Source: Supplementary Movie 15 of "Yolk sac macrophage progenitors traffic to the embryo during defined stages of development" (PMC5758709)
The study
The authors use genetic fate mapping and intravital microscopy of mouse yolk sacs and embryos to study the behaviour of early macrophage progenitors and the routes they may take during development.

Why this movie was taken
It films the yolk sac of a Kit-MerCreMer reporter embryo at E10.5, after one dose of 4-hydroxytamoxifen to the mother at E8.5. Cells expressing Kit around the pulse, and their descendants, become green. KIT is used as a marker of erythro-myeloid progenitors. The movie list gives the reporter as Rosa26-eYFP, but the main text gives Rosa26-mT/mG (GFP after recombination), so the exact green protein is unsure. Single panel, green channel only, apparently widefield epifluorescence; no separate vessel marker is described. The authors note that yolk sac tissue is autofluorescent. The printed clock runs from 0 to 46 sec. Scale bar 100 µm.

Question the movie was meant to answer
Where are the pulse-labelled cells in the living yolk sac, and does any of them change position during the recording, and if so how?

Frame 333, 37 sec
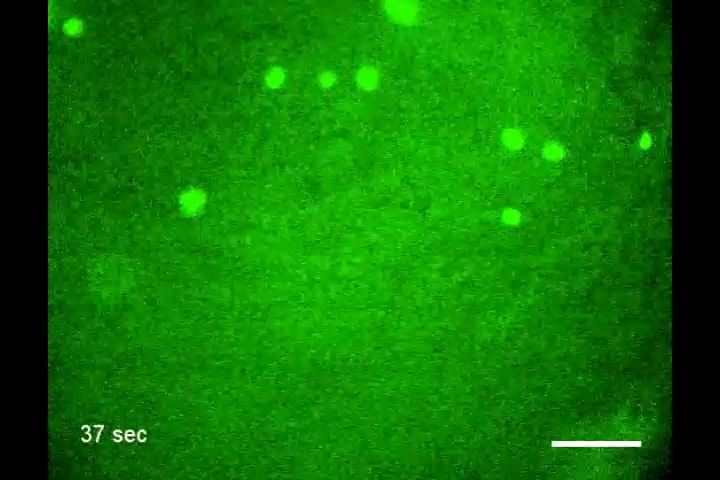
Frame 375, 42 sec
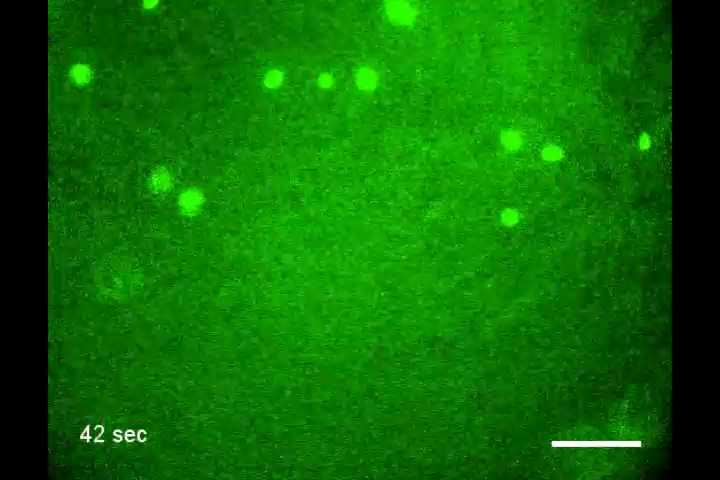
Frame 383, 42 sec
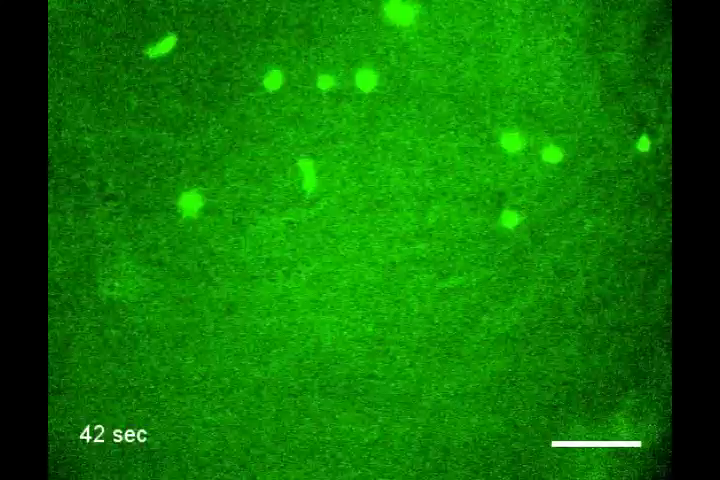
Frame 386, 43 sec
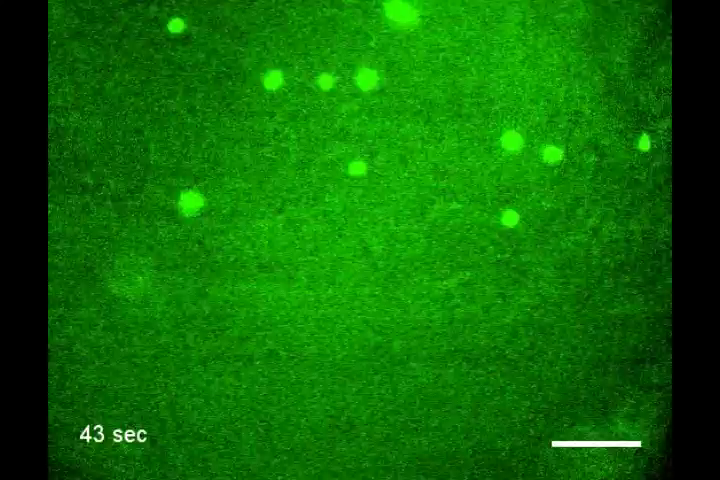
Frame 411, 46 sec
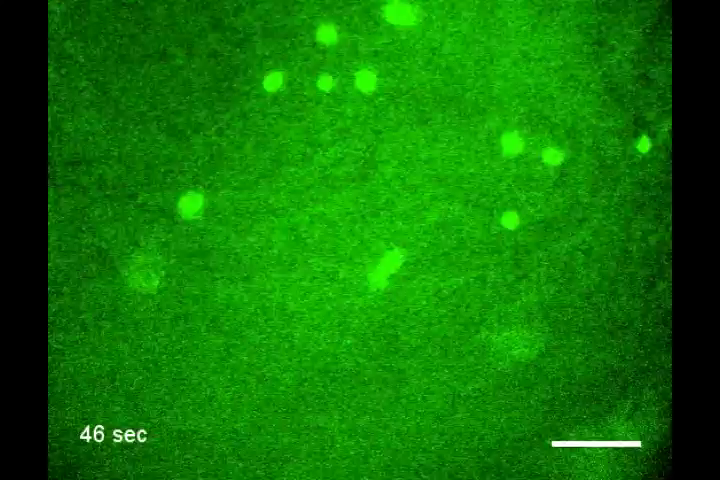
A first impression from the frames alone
The left side seems to start moving late: several slow cells enter and the long-still ring begins to creep within seconds. Seen: the ring holds its place relative to tissue until about 40 sec, then moves inward some 40-50 µm and nearly stops by 45 sec. Slow cells enter the same side from 37 sec, and several speed up at 42 sec. Inference: this timing suggests a local change in perfusion, such as a slow channel opening, an obstructing cell yielding, or flow being redistributed at a branch. The ring cell could be a lodged, defocused cell that was released and then lodged again. A chance cluster of rare labelled cells is also possible.

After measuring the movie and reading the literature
A stuck labelled cell creeps and stops
In a living mouse yolk sac, one labelled cell that sat still for about 40 seconds slid roughly 40 micrometres and almost stopped again, but other labelled cells had already been streaming past it, so the movie does not show that flow on this side had only just begun.

The movie follows rare green cells, descended from Kit-expressing progenitors, in the E10.5 yolk sac. The first reader saw a faint ring on the left, still for most of the recording, move late while slow cells entered nearby, and suggested that local blood flow had changed. Two things cannot be tested: whether the ring is inside a vessel (none is marked), and whether flow changed (unlabelled blood could not be measured).

The movement itself is real. After removing repeated frames and tissue drift, the ring stays within about 5 um until 40.4 s, then slides 39 um to the right and slightly up at 5-13 um/s, and almost stops by 45.9 s. Fits to single images agree. In that interval it is the only one of 8 measured bodies to move more than 1.5 um. Focus does not explain it: at 20.5 s the ring sharpened without shifting.

One other cell, in the upper row, crept 12.8 um against its neighbours, mostly at 32-38 s. So slow shifts are not confined to the left or to the last seconds, which weakens the idea of one local late event.

The ring sharpens as it slides, and two earlier cells passing just below it also went from blurred to sharp as they moved right. I infer a cell held in or on a vessel in sloping tissue, which let go, rolled and slowed. Its speed is within or below the authors' rolling class (mean 25 um/s). Elsewhere one CX3CR1+ cell re-adheres and leaves (Movie 2) and two lodge and stay (Movie 3), but in none of four movies did I find the full still-creep-still sequence.

The perfusion reading is weak. The three late entrants are real, and with the ring's onset would cluster by chance with probability 0.003, but the window was chosen afterwards. At least two labelled cells had crossed beside the ring at 119-408 um/s, at 3 and 19 s. The speed-up at 42 s is one surge shared by two of the three entrants, followed by slowing. Whether the ring shares it cannot be decided: its single-image steps are too noisy.

The paper plots rolling for CX3CR1+ and CSF1R+ cells but only non-adhering speeds for KIT-labelled cells. What is left as new is one KIT-labelled cell, in one movie, showing a behaviour the authors already describe for related cells. Plasma dye with fast imaging would settle whether flow changed.

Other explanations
1. Focus change shifts the ring's image: rejected (<3%). At 20.5 s a refocus took sigma from 14 to 10 px with x still at 110. The blur-position slope before 40 s (0.55 px per px) predicts about 2 px left; it moved 34 px right. After 40 s the still cells kept their size.
2. Replacement by a second body: unlikely (<5%). One body is seen in each image.
3. Tissue drift or stretch: unlikely (<5%) for the ring, as all 7 tracked cells moved at most 1.5 um in the same interval. Over the whole recording one cell shifted 12.8 um and another 4.1 um, so local deformation of this size cannot be excluded elsewhere.
4. Local change of perfusion (first reader): about 12%. For: three entrants and the ring's onset within 4.4 s have a uniform-chance probability of 0.003 (entrants alone 0.025), but region and window were chosen after seeing the data. Against: 2 fast labelled cells beside the ring at 3 and 19 s; the surge at 42 s is brief; texture flicker is flat, without a positive control.
5. Pulsed or stop-go flow with a chance cluster of rare labelled cells: likely for the entrants (about 75%). 2 of 3 entrants share surges; gaps with no detected cell elsewhere in the field also occur earlier (13.5-17.5 s).
6. Active crawling in tissue: <5% at these speeds (established knowledge).

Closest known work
Nearest: PMC5758709 (source, opened): rolling, transient re-adhesion and release of yolk sac CX3CR1+ cells at E10.5, and rolling of CSF1R+ cells at E9.5. Left as new: one KIT-pulse-labelled cell doing something alike, unplotted there. PMC4138559 (passages opened): review of pulsatile yolk sac flow and single-erythroblast tracking; same pulsed flow, no lodging in the passages read. PMC8962364 (opening of abstract only, not opened): adult brain capillary stalling with leukocyte-endothelial interaction; different organ and age.

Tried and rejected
- Ring steps against A2 and B surges: r=0.35 and 0.24 smoothed, -0.13 and 0.35 single-image; too noisy to decide.
- Template matching of the ring: a 26-px window gave 33 px right and 10 px up, agreeing with the fit; a 20-px window gave a false match (24 px left, correlation 0.62).
- Corner cell as the source of A1: not supported, since the corner spot persists intermittently after A1 appears.
- Texture flicker as a proxy for blood: flat, no positive control.
- Automatic search for still-then-moved cells: missed the ring, so its negatives do not count.
- My earlier statement that one reference cell was lost at the top edge: wrong; it crept 12.8 um.
- PubMed Central searches found no report of KIT-lineage cells lodging and releasing in yolk sac vessels; 5 of 10 searches used.

